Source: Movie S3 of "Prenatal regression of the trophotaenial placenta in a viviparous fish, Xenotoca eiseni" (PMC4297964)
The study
The authors use the goodeid fish Xenotoca eiseni, whose embryos develop in the mother's ovary and take up maternal nutrients through trophotaeniae, ribbon-like processes extending from the perianal region. They examine the structure of these processes in embryos, and what becomes of their tissues around birth.

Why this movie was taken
It is a live observation of the shrunken process (the remnant of the trophotaenia) on a fry collected after birth, given as an enlarged view of Movie S2. File order and caption both point to Movie S3; the frames do not label the sample. Single greyscale panel that looks like transmitted light, with no fluorescent marker visible; the imaging mode, the exact age of the fry and any treatment are not stated for this movie. The printed clock runs from 0 to 10.5 s over 101 frames, about 0.1 s per frame. Scale bar 100 µm; field about 580 µm wide.

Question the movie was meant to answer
Is there blood flow inside the process at this stage, and if so, where does it run?

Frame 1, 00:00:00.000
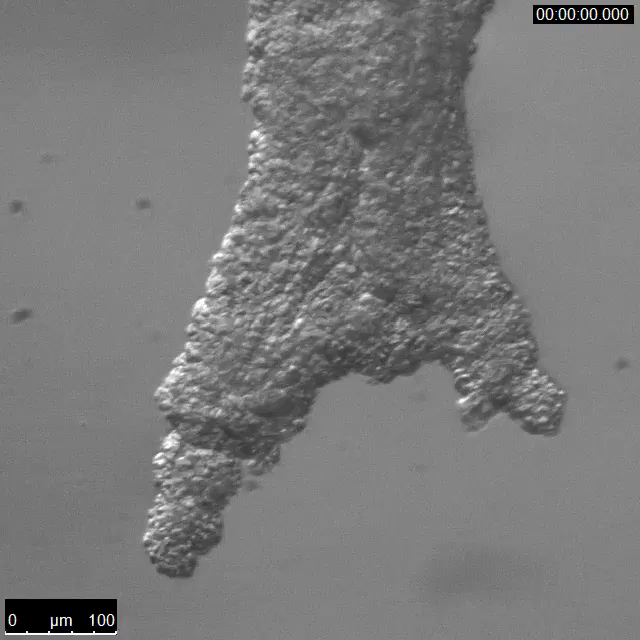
This is the far end of a regressed trophotaenia, the ribbon an embryonic goodeid grows from its perianal region to feed inside the mother's ovary. In the working organ, as known from other work, a single layer of gut-like absorptive epithelium takes up maternal nutrients by endocytosis, and a core of connective tissue carries the vessels (PMC8278012). Birth ends that supply, so the epithelium loses its task, but the vessels need not close at the same moment. The movie tests whether red blood cells still travel through the core, and by what route.

The field shows only the forked tip: in the wider view of Movie S2 the process runs on for more than 1.5 mm toward the fry. Here a trunk roughly 200 µm wide splits into two unequal stubs, the longer one pinched near its end. Its surface is cobbled with bumps around 10 µm across, fitting rounded or contracted epithelial cells, which is consistent with regression, though relief contrast alone cannot show that cells are dying. A furrow runs from the trunk toward the longer stub and could follow an underlying vessel or merely folded epithelium. One still frame cannot reveal flow; blood cells would have to shift between frames within a fixed path.

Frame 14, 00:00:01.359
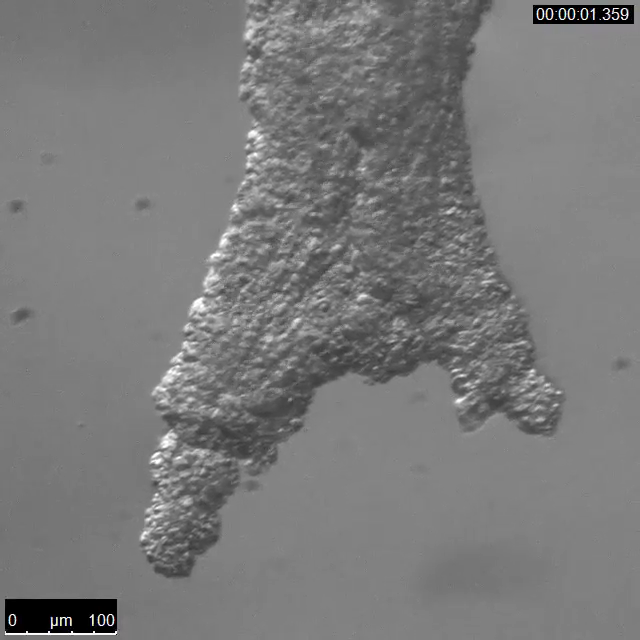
Blood is circulating inside the process while the whole tip sways. Once the sway is discounted, most of the tissue surface is steady from frame to frame, but cell-sized grains keep shifting along narrow, fixed tracks. A track about 20 µm wide enters along the longer stub's side of the trunk. It breaks up near that stub's base into loops and finer branches, and a second track leads back up the trunk nearer the shorter stub. Grains travel distally in the branches at roughly 60 to 120 µm/s and back toward the fry in the second track at about 180 µm/s. That fits red cells passing down one vessel, turning, and returning in another. The shorter stub and the part beyond the pinch show no comparable change.

The sway itself carries trunk and both stubs together: a few micrometres one way until about 0.8 s, then back past the start. It probably comes from the attached fry, through breathing or slight body movement, or from the surrounding fluid. The epithelial bumps keep their neighbours, and no cells are seen to detach.

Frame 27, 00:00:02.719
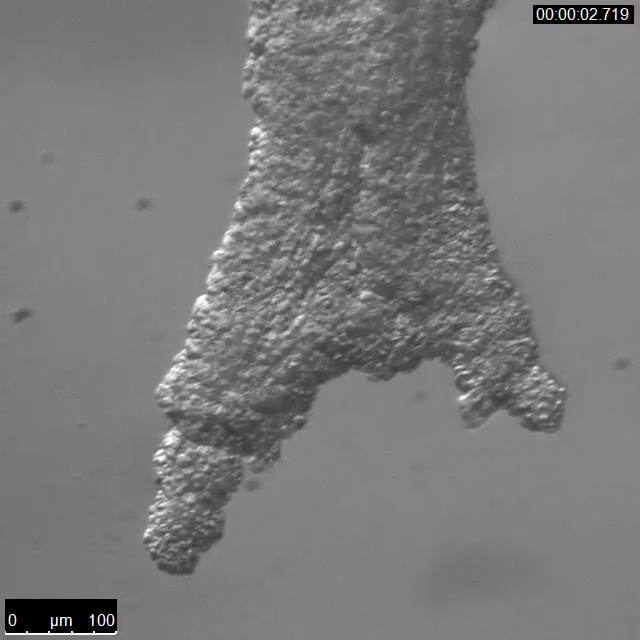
Blood keeps following the same loop: down the longer-stub side of the trunk, through branches at that stub's base, and back up nearer the shorter stub. Its tracks stay fixed relative to the tissue, as vessels in the core should. Grains in the branches move distally at about 80 to 140 µm/s, and those in the return vessel move toward the fry at about 220 µm/s. The upper furrow is not the inflow vessel, which lies 20 to 35 µm nearer the outer margin, but the return vessel runs along the furrow's lower part. The shorter stub again shows no sign of flow.

The tip leans slightly until about 1.8 s, then moves back and ends roughly 3 µm past its earlier position. Dark particles outside stay in place, so the whole field is not moving. A faint particle near the longer stub drifts the same way as the tissue, so fluid moves as well, and the source of this second swing cannot be settled.

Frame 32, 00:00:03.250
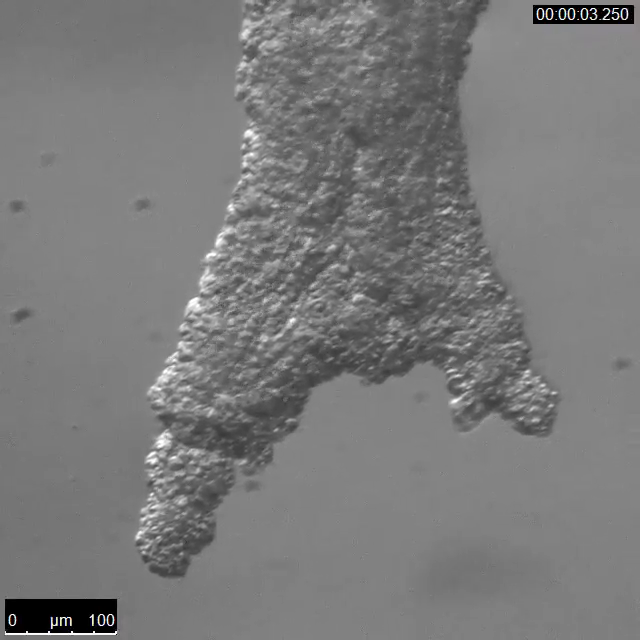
Circulation continues unchanged while the process is pulled sideways by about 7 to 8 µm, mostly after roughly 2.9 s. Allowing for that shift, cell-sized grains in the branches at the longer stub's base still move distally, at around 140 µm/s. A red cell therefore covers more than its own length between frames, which explains why single cells are hard to follow by eye. The return vessel is active too, though its speed is not resolved in this short stretch.

Trunk and both stubs shift by nearly the same amount, with little bending, so the force probably enters from the fry's side. A faint particle beside the longer stub moves the same way by several micrometres, so fluid motion is not excluded; the dark particles that stay put may be stuck to the dish. The epithelial bumps and the pinch ride along unchanged, with no cell seen to leave.

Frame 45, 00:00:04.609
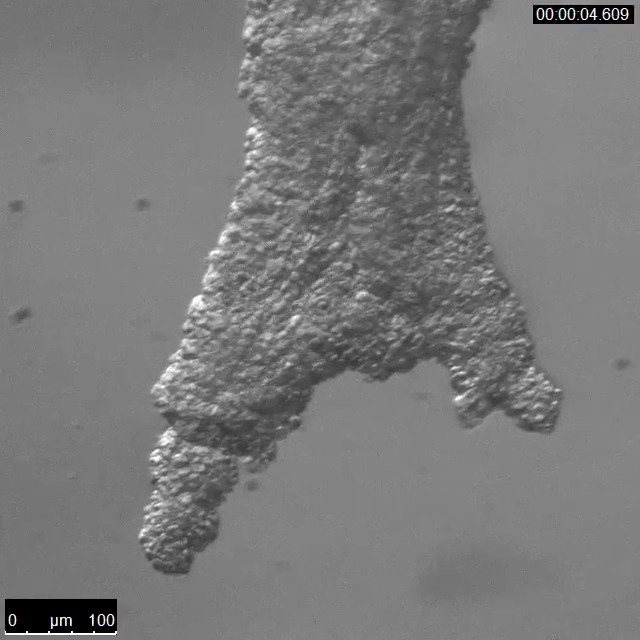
Blood continues through the loop as the process finishes one swing and recoils. In the branches at the longer stub's base, grains move distally at about 100 to 140 µm/s, and in the vessel returning up the trunk they move toward the fry at about 185 µm/s. The lowest loops turn back about 30 to 45 µm short of the pinch, so the longer stub's tip lies beyond the resolvable circulation.

The tip moves about 2 to 3 µm farther until roughly 3.6 s, then returns by about 6 µm over a second. A faint particle beside the longer stub goes back with it, so the fluid takes part. Each swing lasts around a second and their spacing is uneven, so body movement or breathing seems more likely than a heartbeat, which in other teleost fry is usually faster. The ring-shaped epithelial bump beside the furrow and the marginal bumps keep their places, so the changing grain lies in vessels beneath and is not a rearranging surface.

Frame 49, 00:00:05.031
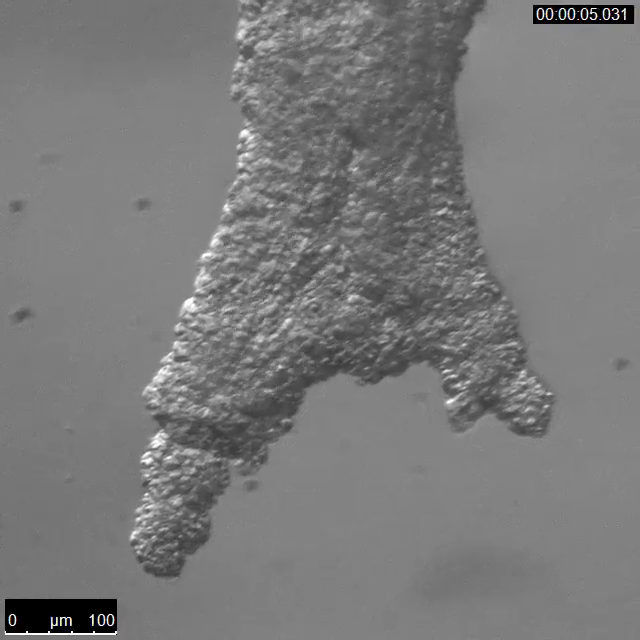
Blood flow persists through a quicker swing. Trunk and stubs travel together by about 7 to 8 µm sideways and 2 to 3 µm distally in 0.4 s, yet the vessels keep their course within the tissue. Grains in the branches move distally at roughly 115 to 190 µm/s, and those in the return vessel move toward the fry at about 220 µm/s. Sway of this size therefore neither creates the changing grain nor visibly interrupts it; tissue off the vessels is steady once the sway is discounted.

The fry is probably displacing the process again, with the largest step last. A faint particle beside the longer stub moves almost equally, so fluid is carried along or contributes. The epithelium rides without rearrangement: marginal bumps, the ring-shaped bump and the cobbles of the pinched stub keep their neighbours.

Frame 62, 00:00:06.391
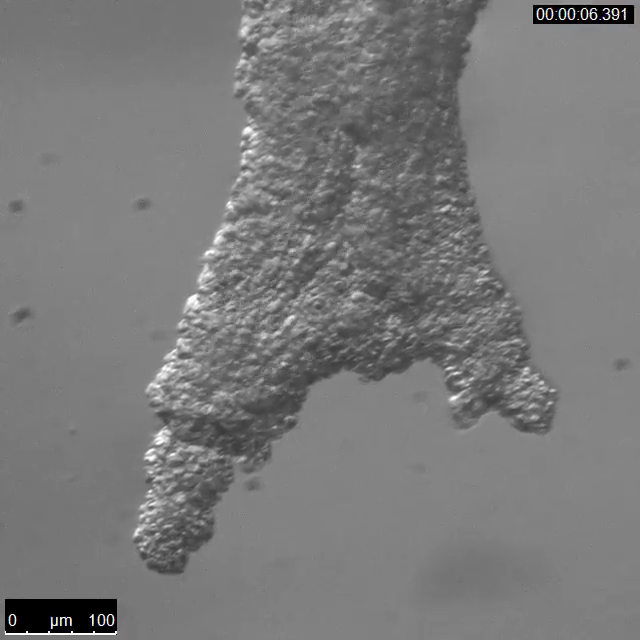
Blood keeps running through the core as the process relaxes, and the slow return shows it well. The ring-shaped epithelial bump and larger cobbles stay steady while grains pass along the fixed tracks. They go distally at about 90 to 150 µm/s in the branches at the longer stub's base, and toward the fry at about 220 µm/s in the vessel leading back up the trunk. Several loops bulge toward the outer margin, so the turning point is a small network and not a single bend. Neither the shorter stub nor the tissue beyond the pinch shows comparable flow.

The tip goes another 2 to 3 µm until about 5.3 s, then returns roughly 5 to 6 µm over the next second and about 3 µm toward the trunk. Fast displacement with slower recovery fits a brief pull from the fry, then elastic recoil. A faint particle beside the longer stub drifts about 3 µm the same way, so fluid moves too and drag is not excluded.

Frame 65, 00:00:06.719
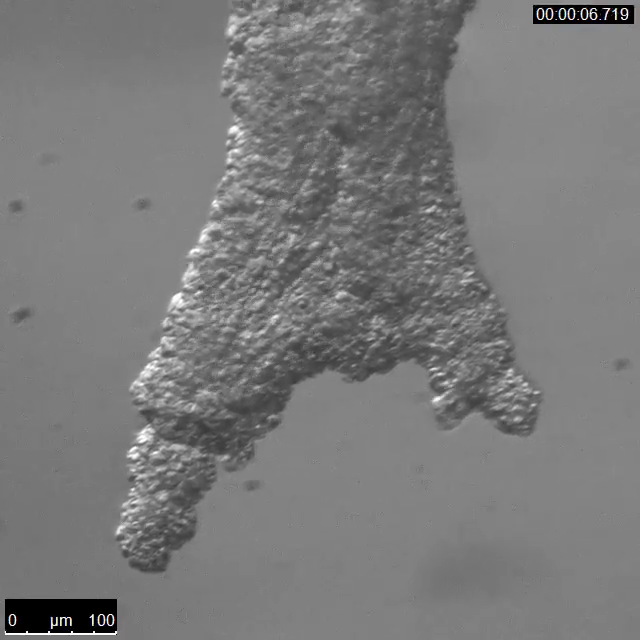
The fry probably gives the process its sharpest tug so far: the tissue is nearly still for 0.1 s, creeps about 2 µm, then jumps roughly 12 to 14 µm in the last 0.1 s, the same way as the previous pull. The longer stub's tip travels farther than the trunk, so the tip also pivots a little, as if swung from its base. So abrupt a start suggests a muscular twitch, though breathing movements are not excluded. A faint particle beside the longer stub is carried nearly as far, so its motion does not separate traction from drag.

Blood keeps flowing through the tug. Grains in the inflow branch move distally at about 100 µm/s, with the closest match from one frame to the next seen so far, while those in the return vessel move toward the fry at about 200 µm/s. The ring-shaped epithelial bump and the pinched stub's cobbles match closely over the same moments, so neither noise nor changing relief explains the movement.

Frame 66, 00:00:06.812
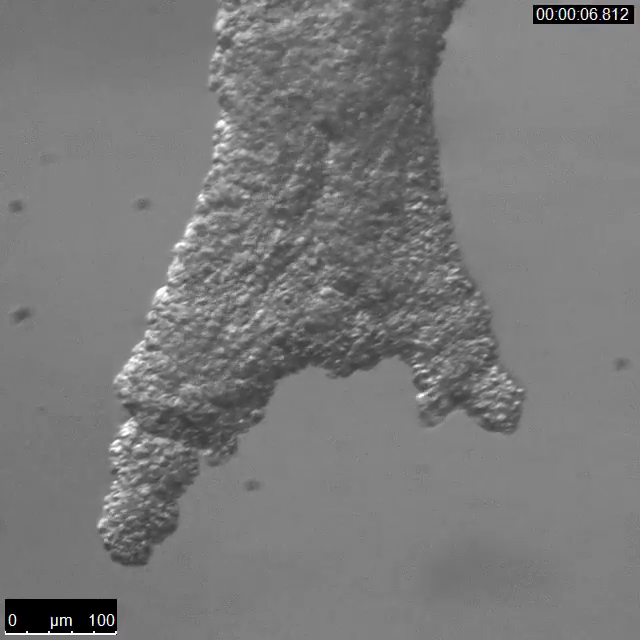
The fry's tug probably continues without pause: the tip travels the same way again, about 13 µm at the trunk and 17 µm at the longer stub's end in under 0.1 s, at least as fast as the preceding jump. The longer stub also moves about 6 µm toward the trunk end and the shorter one about 2 µm, so the tissue turns by roughly 0.7 degrees. It is swung almost rigidly, neither stretched nor bent at the pinch. That fits force entering from the fry's side, probably from a muscular twitch, although the surrounding fluid seems to be carried along as well.

The epithelium withstands the tug with no visible cell loss; the ring-shaped bump and stub cobbles keep their neighbours. When the displacement is discounted, the grain still changes along the same inflow, branching and return tracks and far less elsewhere, so the pull does not visibly stop blood flow. One step this large is too little to measure its direction.

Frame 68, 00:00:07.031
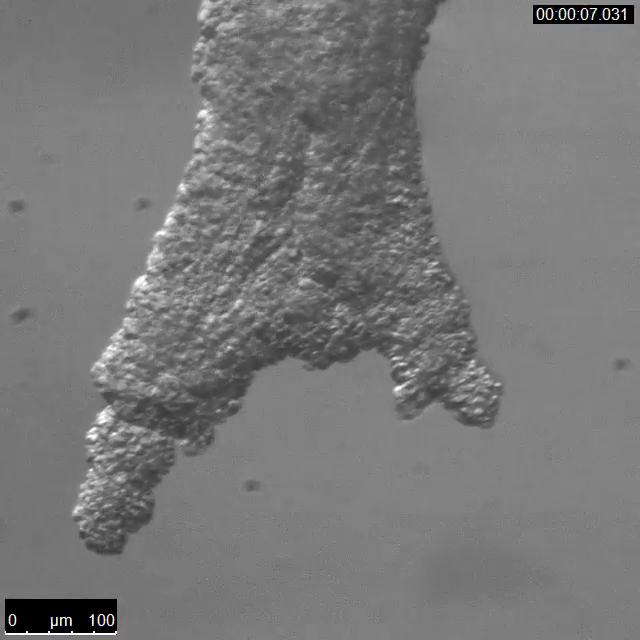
The fry probably keeps pulling the process the same way, but unevenly. In the first 0.1 s the stubs travel only about 6 to 8 µm, slower than in the preceding jump, then about 14 to 15 µm in the next 0.1 s, with no return yet. The longer stub's tip ends some 22 µm sideways and 11 µm toward the trunk end, against about 18 and 8 µm for the mid-trunk, so the tissue is drawn in and turned by roughly another degree. A pull lasting over 0.3 s with renewed acceleration fits a body bend or repeated muscle contractions better than a single twitch. Still particles nearby probably lie on the dish, so drag cannot be judged from them.

The pinch, ring-shaped bump and marginal epithelial cells ride along in their places, so the regressing tissue holds together under this load. With the sway discounted, the grain still changes along the vessels at the longer stub's base and up the trunk, much more than in the shorter stub. Blood therefore probably keeps moving during the pull.

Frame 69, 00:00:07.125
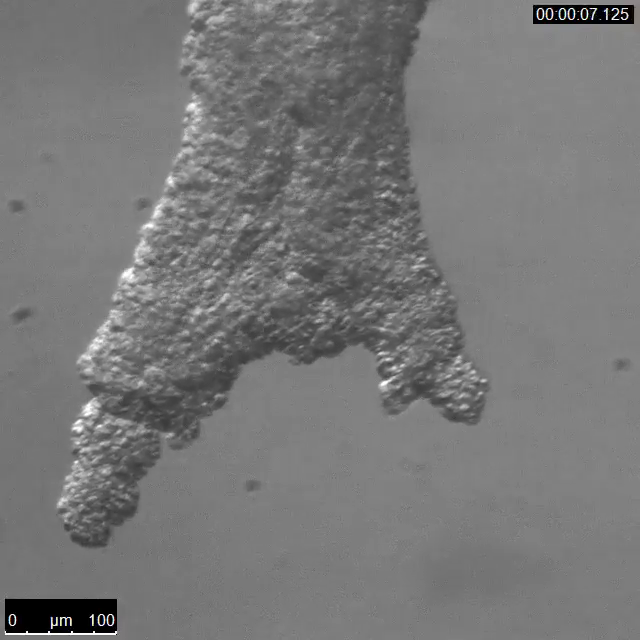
The fry probably keeps drawing the process in at undiminished speed. In just under 0.1 s the longer stub's tip travels about 14 µm sideways and 7 µm toward the trunk end, the mid-trunk about 11 and 5 µm, and the shorter stub about 13 and 4 µm. The tissue therefore turns by roughly another half degree without bending at the pinch. A pull now lasting about 0.4 s without recoil fits a sustained body bend better than a brief twitch.

A particle beside the trunk's outer margin stays put while the advancing epithelium closes in on it. Fluid pushed ahead of the tissue should move a free particle that near, so this one may be stuck to the dish or lie in another plane, and its stillness says little about drag.

Epithelial bumps and the small lobe beside the pinch keep their places, with no cell loss seen. The inflow, branching and return tracks can still be recognised by their changing grain once the sway is discounted, so blood probably continues to pass.

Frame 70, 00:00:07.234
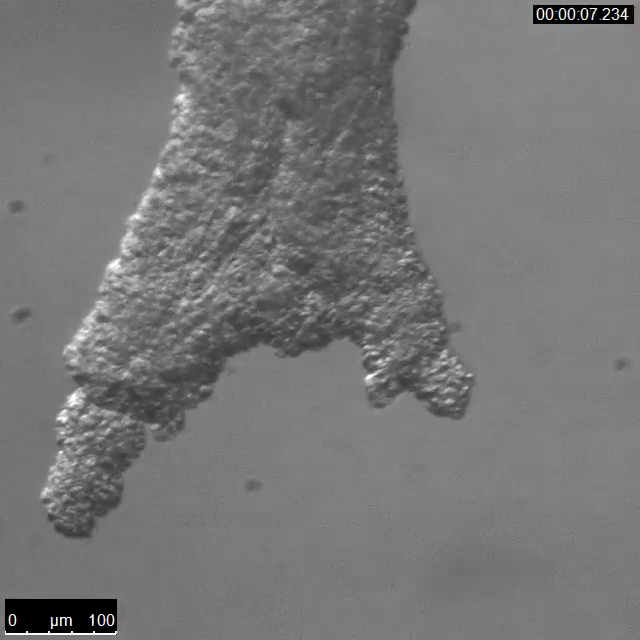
The fry keeps drawing the process in, probably, still without recoil after about half a second. In 0.1 s the longer stub's tip goes about 14 µm sideways and 9 µm toward the trunk end, the shorter stub about 13 and 5 µm, so the tissue turns by roughly another half degree while the pinch holds its shape. This continues to fit a sustained body bend.

The trunk's margin now covers the particle it was approaching, while another emerges unmoved from behind the shorter stub. These particles therefore lie in a different plane, probably on the dish, and their stillness says little about fluid drag.

The furrow toward the longer stub shows clear, nearly parallel edges. Its lower part coincides with the return vessel, so those edges probably reflect that vessel lying beneath the epithelium, although a fold could run beside it. With the sway discounted, the grain along this vessel and along the inflow branches still changes more than the tissue around them, though the contrast is lower as the surface softens in focus.

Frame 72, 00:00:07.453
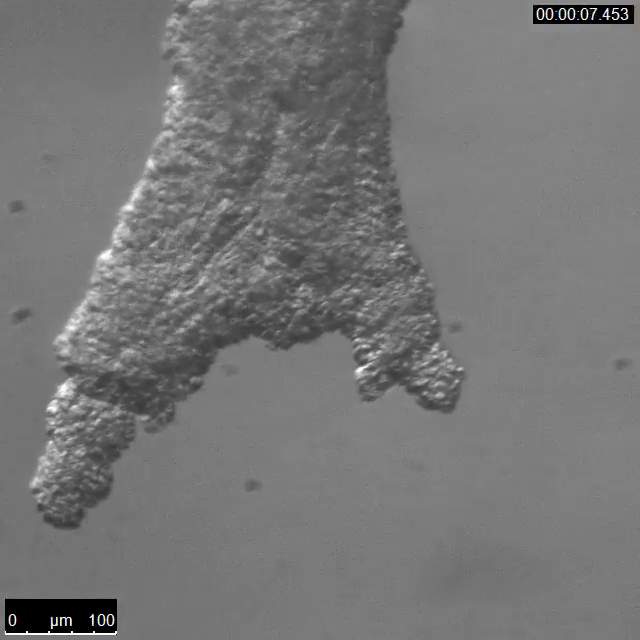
The fry's pull is probably running out. The longer stub travels about 8 to 9 µm sideways in the first 0.1 s, then only about 1 µm in the next, with a further 2 µm or so toward the trunk end; no recoil has begun. Over both steps the longer stub shifts slightly more than the shorter one, so the tip turns a little further, and the pinch keeps its shape. An effort that builds and fades over roughly 0.7 s fits a body bend, although breathing is not excluded. The particles uncovered beside both stubs have not moved, consistent with their lying on the dish.

The furrow keeps its paired edges as the tissue slows, so motion blur did not create them, and the return vessel runs along its lower part. Around this moment, from about 7.0 to 7.45 s, grains in the inflow branch still match best with a distal movement of about 120 µm/s. Blood therefore keeps circulating at the end of the pull. Marginal epithelial cells stay attached.

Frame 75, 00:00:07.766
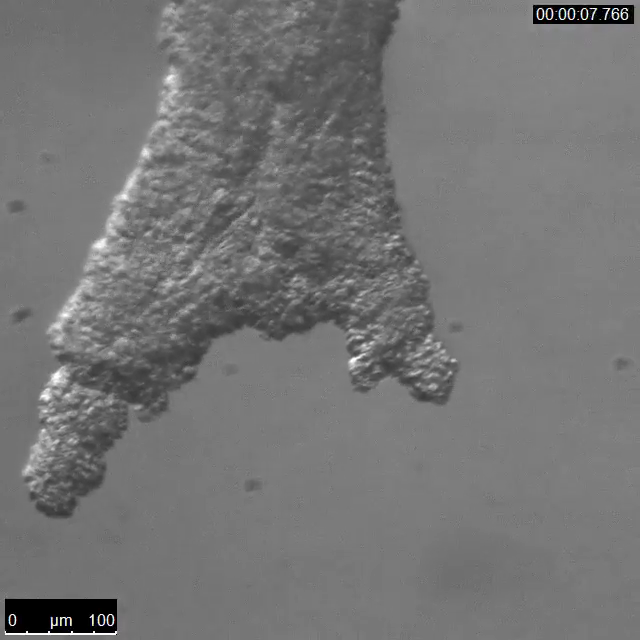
The fry's pull renews, then begins to relax sideways. The process creeps about 2 to 3 µm in the first 0.1 s, moves about 6 µm sideways and 6 µm toward the trunk end in the next, then swings back sideways by about 3 µm. It keeps its inward displacement, so sideways bending and inward traction probably relax at slightly different times. This still suggests body movement, with breathing not excluded. The pinch keeps its shape, so this first recoil belongs to the whole tip, not to the stub alone.

The marginal epithelial cells and the small lobe beside the pinch stay attached. The furrow toward the longer stub keeps its paired edges through both the pull and the return, as fits a stable vessel or fold. Grain still changes along the inflow, branching and return tracks, about twice as much as in the shorter stub. The contrast is weaker than before, at least partly because the pulled tissue has softened in focus, so slower flow cannot be inferred and direction is not resolved here.

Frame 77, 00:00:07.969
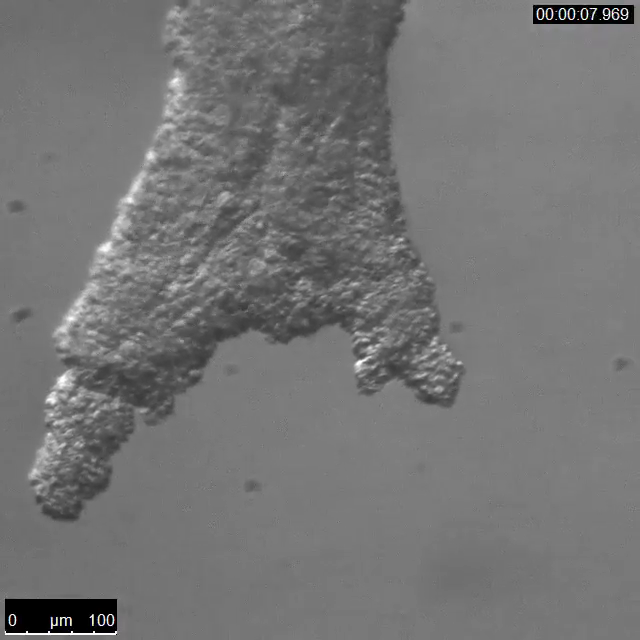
The process keeps relaxing, and its inward displacement now starts to ease as well. Over 0.2 s both stubs swing back sideways by about 5 to 6 µm in two similar steps and slide roughly 2 to 3 µm away from the trunk. The inward part may therefore simply have lagged the sideways part by a moment. A return of around 25 to 30 µm/s, several times slower than the pull, fits the fry releasing its bend while the tissue recoils elastically.

The marginal epithelial cells, the pinch and the lobe beside it return intact. The furrow keeps its course, but one of its paired edges softens while the ring-shaped epithelial bump beside it becomes clearer, so tilt or focus affects those edges. Even so, the grain keeps changing along the vessel tracks at the longer stub's base and in the trunk, and stays quiet in both stub ends. Blood flow therefore persists, although its direction cannot be read in so few softened frames.

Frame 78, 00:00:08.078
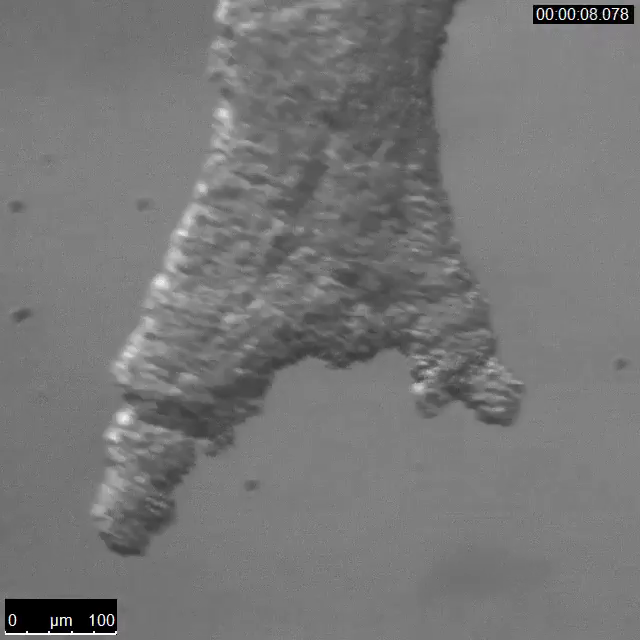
The fry probably now bends back the other way, because the remnant's gentle return suddenly becomes the fastest movement so far. In about 0.1 s the longer stub's tip travels roughly 60 µm sideways and 32 µm away from the trunk end, the mid-trunk about 44 and 28 µm, and the shorter stub about 54 and 17 µm. This reverses more than half of the preceding pull. At around 600 µm/s or more, it outpaces that pull several-fold, so slow elastic recoil, which I proposed, cannot be the whole account; an active muscle contraction is likelier, though abrupt release of tension is possible.

The remnant turns by 2 to 3 degrees almost rigidly. The pinched stub and its neighbouring lobe stay attached, so the regressing tissue tolerates even this swing.

The epithelial cobbles and furrow smear during the movement, so the dark patches along the furrow cannot be read as blood, and flow is untestable here.

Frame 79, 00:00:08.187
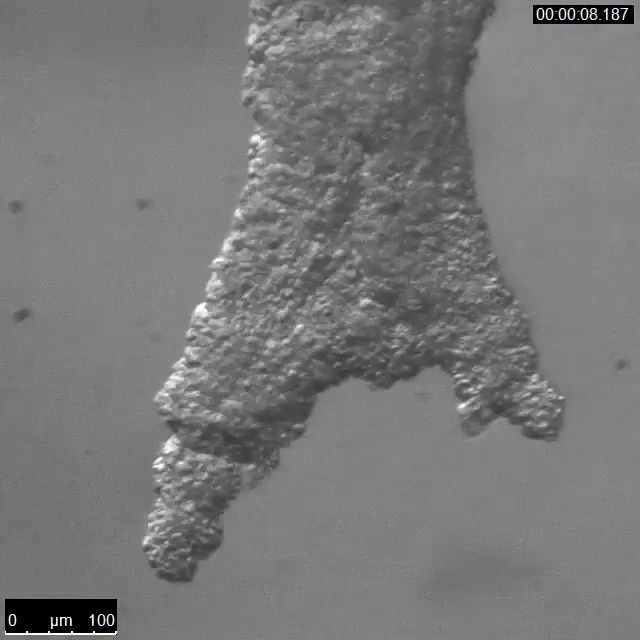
The fry probably completes the fast return stroke here, and the remnant is already slowing. In about 0.1 s the longer stub's tip swings on by roughly 43 µm sideways and 22 µm away from the trunk end, the mid-trunk by about 30 and 25 µm, and the shorter stub by about 37 and 13 µm. That is near 450 µm/s, against 600 µm/s or more before. Added to the earlier steps, this roughly undoes the whole pull, so the fry may only be straightening; that weakens my suggestion of a bend the other way. Muscle contraction or abrupt release of tension could each drive it.

The remnant turns by nearly 2 degrees more with the stub spacing unchanged, and the lobe beside the pinch stays attached. As the tissue slows, individual epithelial bumps become distinct again and the dark patches along the furrow break up into fine grain, confirming they were motion smear rather than blood. The displacement still hides any red-cell movement in the core.

